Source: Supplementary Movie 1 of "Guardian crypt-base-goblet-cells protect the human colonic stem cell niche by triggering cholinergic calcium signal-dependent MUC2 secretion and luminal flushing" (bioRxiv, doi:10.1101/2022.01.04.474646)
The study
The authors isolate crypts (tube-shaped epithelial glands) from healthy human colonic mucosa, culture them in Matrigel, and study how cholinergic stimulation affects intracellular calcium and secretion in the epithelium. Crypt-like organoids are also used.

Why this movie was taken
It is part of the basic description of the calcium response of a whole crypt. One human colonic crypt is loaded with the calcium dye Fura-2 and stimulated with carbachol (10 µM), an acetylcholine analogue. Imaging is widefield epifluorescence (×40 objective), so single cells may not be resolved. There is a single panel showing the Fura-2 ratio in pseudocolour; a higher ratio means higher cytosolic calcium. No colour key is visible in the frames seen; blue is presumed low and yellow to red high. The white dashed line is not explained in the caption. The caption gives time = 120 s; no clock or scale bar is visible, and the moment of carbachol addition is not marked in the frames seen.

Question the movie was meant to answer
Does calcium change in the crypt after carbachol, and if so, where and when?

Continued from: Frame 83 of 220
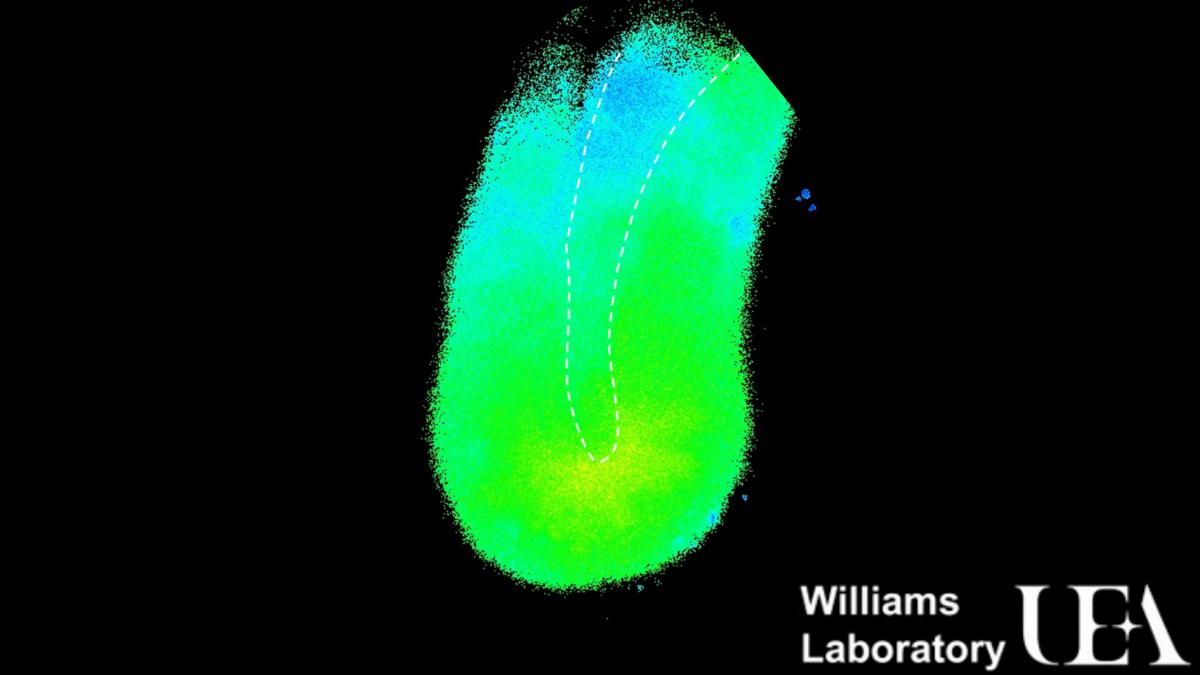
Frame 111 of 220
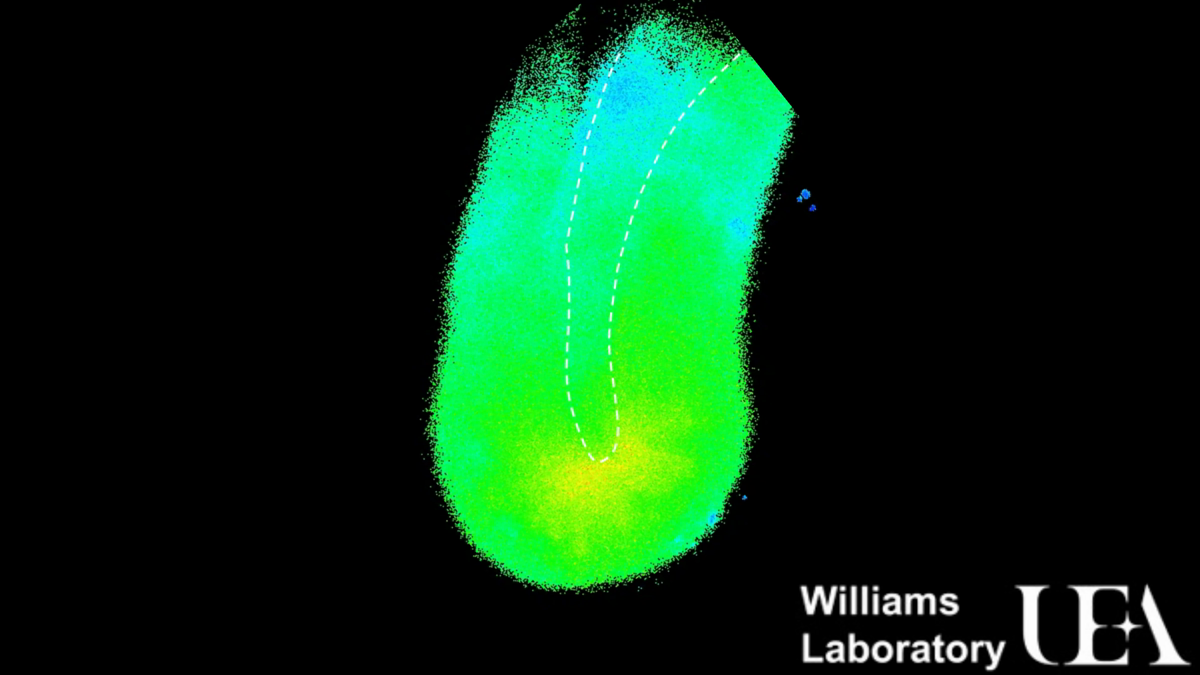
The opposite wall of the upper crypt is now catching up with the wall on the originating side, as its last low band fills in, while the base climbs too. Over about 15 seconds, if frames are evenly spaced, the Fura-2 ratio in the opposite wall rises both near the mouth and in the band below, leaving almost no dip. Filling on both sides of the band fits upper cells responding to carbachol themselves, later and more weakly, better than a single wave from the base, though widefield blur could also smooth the gap.

On the originating side, the mid-crypt wall roughly holds its level and the band above it rises only slightly. A small low patch at its basal edge persists, perhaps a poorly responding cell or a local dye difference.

Around the lumen tip, calcium creeps higher by about as much as the opposite upper wall gains, so the base-to-mouth gradient remains. Continued receptor signalling probably sustains this, since carbachol resists breakdown, with store-operated entry a plausible contributor. The region over the upper lumen rises a little but stays lowest.

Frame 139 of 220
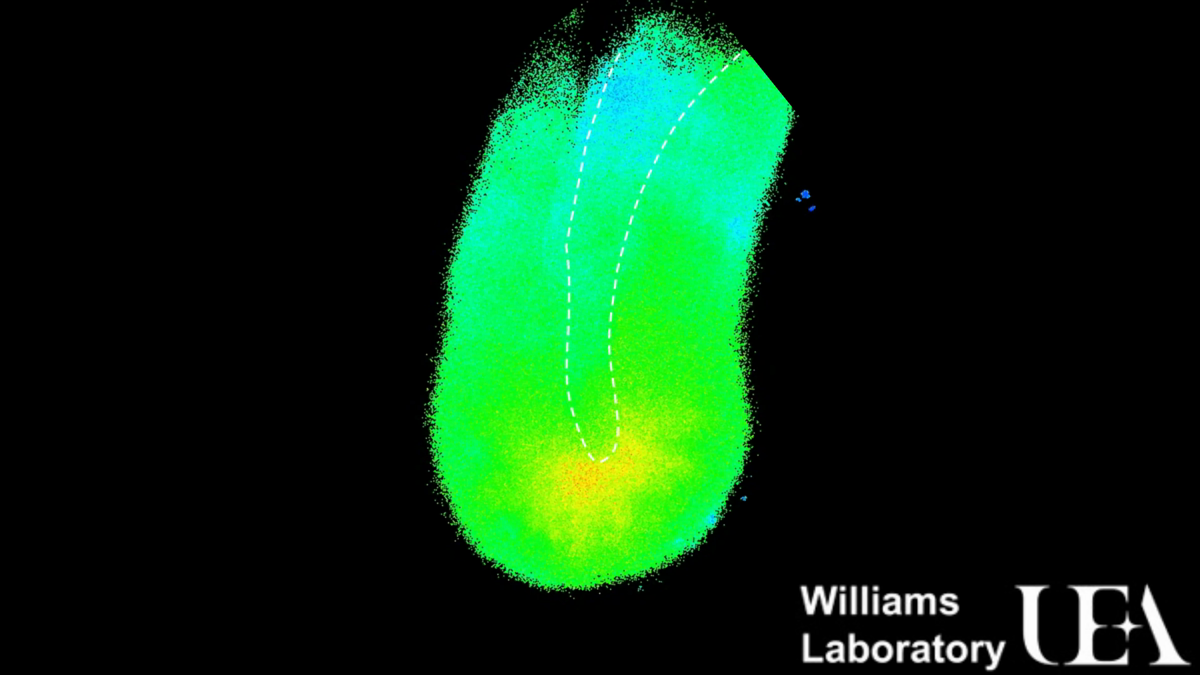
Cells at the crypt base push their calcium slightly higher and then largely hold it, while most of the epithelium above gains much less. Over about 15 seconds, if frames are evenly spaced, the Fura-2 ratio beneath the lumen tip climbs through roughly the first two-thirds and then nearly levels off. Its highest point stays just below the tip, slightly toward the wall that had lagged, so the strongest calcium signal need not stay in the cells that responded first.

The outer basal rim also rises, by a third to a half as much, and the wall at mid-crypt and above on the originating side hardly changes, which again makes a general dye drift unlikely. The weak band in the opposite wall fills only a little more, and the originating wall's upper edge does not advance, so spread up the crypt has almost stopped. The lasting gradient probably reflects stronger receptor signalling or calcium entry in basal cells, with pumps balancing a smaller input higher up. No oscillations appear, although widefield averaging could hide unsynchronised ones in single cells.

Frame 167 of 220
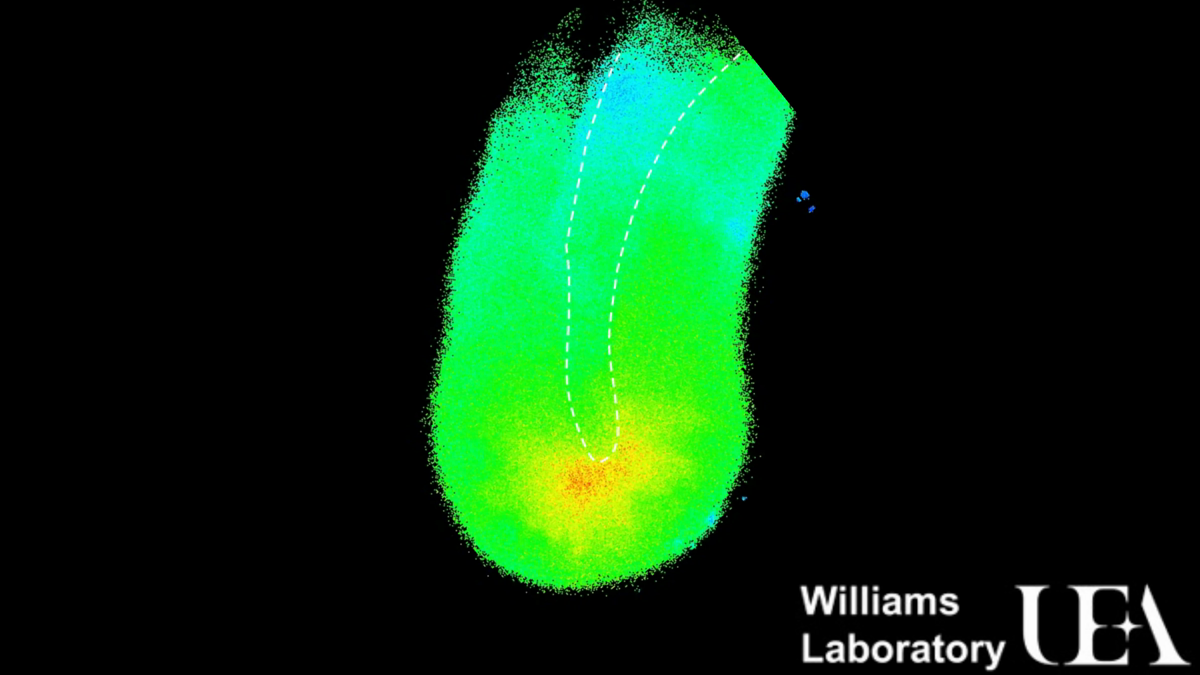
Cells at the crypt base are still raising their calcium slightly, while the upper crypt gains very little, so the base-to-mouth gradient steepens a little. Over about 15 seconds, if frames are evenly spaced, the highest Fura-2 ratio intensifies and widens just below the lumen tip, climbing slowly and fairly steadily after the short near-plateau and slackening only toward the end. The peak stays where it was, and the response does not move further up either wall.

The region over the upper lumen stays lowest and shows no decline, so nothing suggests that pumps there are overtaking calcium input. The lack of decline at the base suggests that muscarinic signalling has not strongly desensitised, and that calcium entry probably helps sustain the rise while released calcium is pumped away. Local strengthening without a matching rise above makes a uniform dye or background drift unlikely, but widefield overlap still hides which basal cells contribute.

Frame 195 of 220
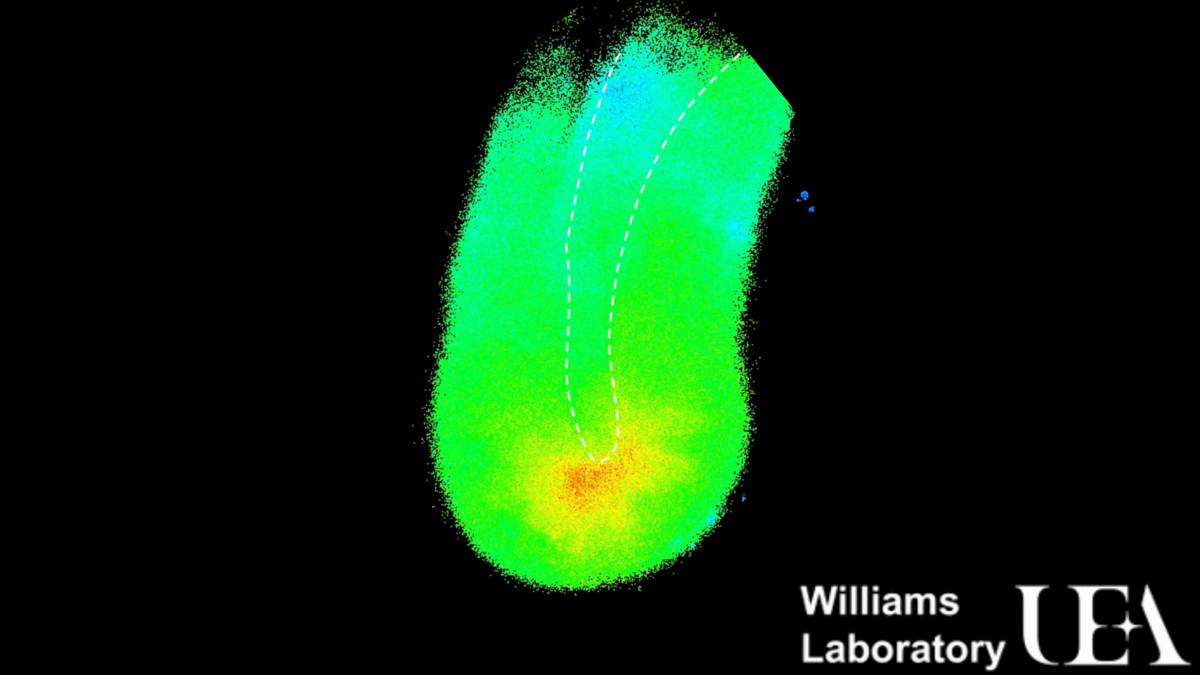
The crypt epithelium is now mostly holding a sustained, graded calcium response: cells around the base keep calcium highest, and those toward the mouth stay at a lower, nearly steady level. Over about 15 seconds, if frames are evenly spaced, the Fura-2 ratio just below the lumen tip edges up by only about 2-3% of its total rise. The response does not move further up either wall. The low patch at the basal edge of the originating wall and the low region over the upper lumen both persist.

With no fall after more than a minute and a half of recording, pumping is probably being matched by continued muscarinic signalling and calcium entry, since finite stores alone would be expected to run down. The dim margin near the mouth frays a little without a matching ratio change inside it, which fits weak dye signal rather than cells losing their response.

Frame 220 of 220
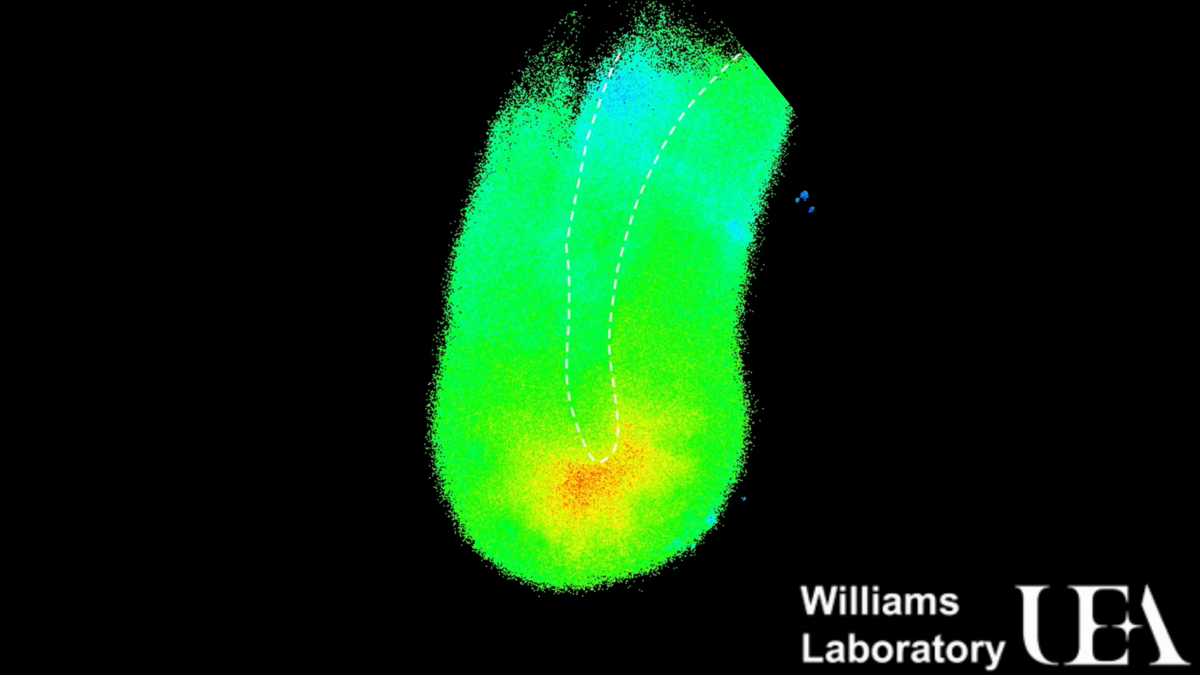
The crypt epithelium ends the recording in the same sustained, graded calcium state: basal cells hold calcium highest just below the lumen tip, and cells toward the mouth remain at a lower, steady level. Over about 14 seconds, if frames are evenly spaced, Fura-2 ratio changes at the base and along both walls stay close to flicker. The low patch at the originating wall's basal edge and the low region over the upper lumen also persist, so no late wave or recovery begins.

Across the movie, calcium rose first and most strongly around the lumen tip and reached much of the lower crypt within seconds. A small patch of upper wall near the mouth began almost as early but weakly, and the rest of the upper crypt filled in slowly. Basal cells probably have stronger muscarinic signalling or calcium entry, with pumps balancing this continued input. The recording cannot separate store release from entry, or give the delay after carbachol because its addition is unmarked. Widefield overlap also leaves the initiating cell type, and whether it secreted, unresolved.

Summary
The crypt is a single-layered epithelium wrapped around a lumen that ends blindly at the base. Carbachol most likely acts on muscarinic receptors, mainly M3 in this tissue, so that Gq and IP3 release stored calcium. Times assume 220 frames evenly span 120 s.

The epithelium held a low, nearly uniform Fura-2 ratio for the first 3–4 s. Calcium then began to rise beside the lumen tip, clearly by 5 s. A small patch of upper wall near the mouth rose almost as early but weakly, with a band near rest between them. By 19 s, the rise filled most of the base and had climbed past mid-crypt on the originating side, less far on the other. Most upper cells filled in more slowly and weakly until about 60–75 s. The peak, by then just below the lumen tip, kept climbing unevenly to about 90 s, then largely held until 120 s, with no visible recovery.

Continued receptor signalling and store-operated entry, balanced by pumps, probably sustain this state. The movie does not separate release from entry, or show secretion.

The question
Yes: calcium rises in the crypt, first and most strongly around the lumen tip at the base, and later and less strongly over most of the wall toward the mouth. Frames 1–5 show rest, frame 16 the local start with a weak second site in the upper wall, frames 21–35 the spread through the lower crypt, frames 58–139 the slower filling above, and frames 167–220 the sustained base-high gradient.

The movie answers where clearly at the level of crypt regions, but not of single cells. It answers when only partly: the order is clear, but addition is unmarked, so the delay after carbachol is unknown. Attributing the rise to carbachol rests on the caption, because this is one crypt without a vehicle or antagonist control.

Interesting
1. Calcium rose first beside the lumen (frame 16), although carbachol probably acts basally. Sensitive apical IP3 receptors could explain this. A confocal movie of another crypt from the study also starts at the luminal edge of the base. Confidence is moderate to high for the location, low for the mechanism, because overlying cells blur together here. Fast confocal imaging with IP3-receptor staining and cell-type markers would test it.

2. A patch of upper wall near the mouth rose within seconds of the base, while the band between stayed near rest (frame 16) and still lagged later (frame 58); the opposite wall showed only a shallow dip (frame 83). Some upper cells probably respond on their own rather than receive a wave from the base. Confidence is moderate for the separate site, low for the mechanism. Local carbachol puffs, with and without gap-junction blockers, would test it.

3. Basal calcium never fell, and its peak moved from the starting site toward the wall that had lagged, mostly by frame 83. Sustained entry, or different cells initiating and maintaining the response, could explain this. Basal dominance would fit M3 receptors reported on mouse crypt-base stem cells (PMC6949263). Confidence is high for the persistence, low for the causes. Calcium-free medium, Orai blockers, atropine added mid-response and single-cell tracking would test these.

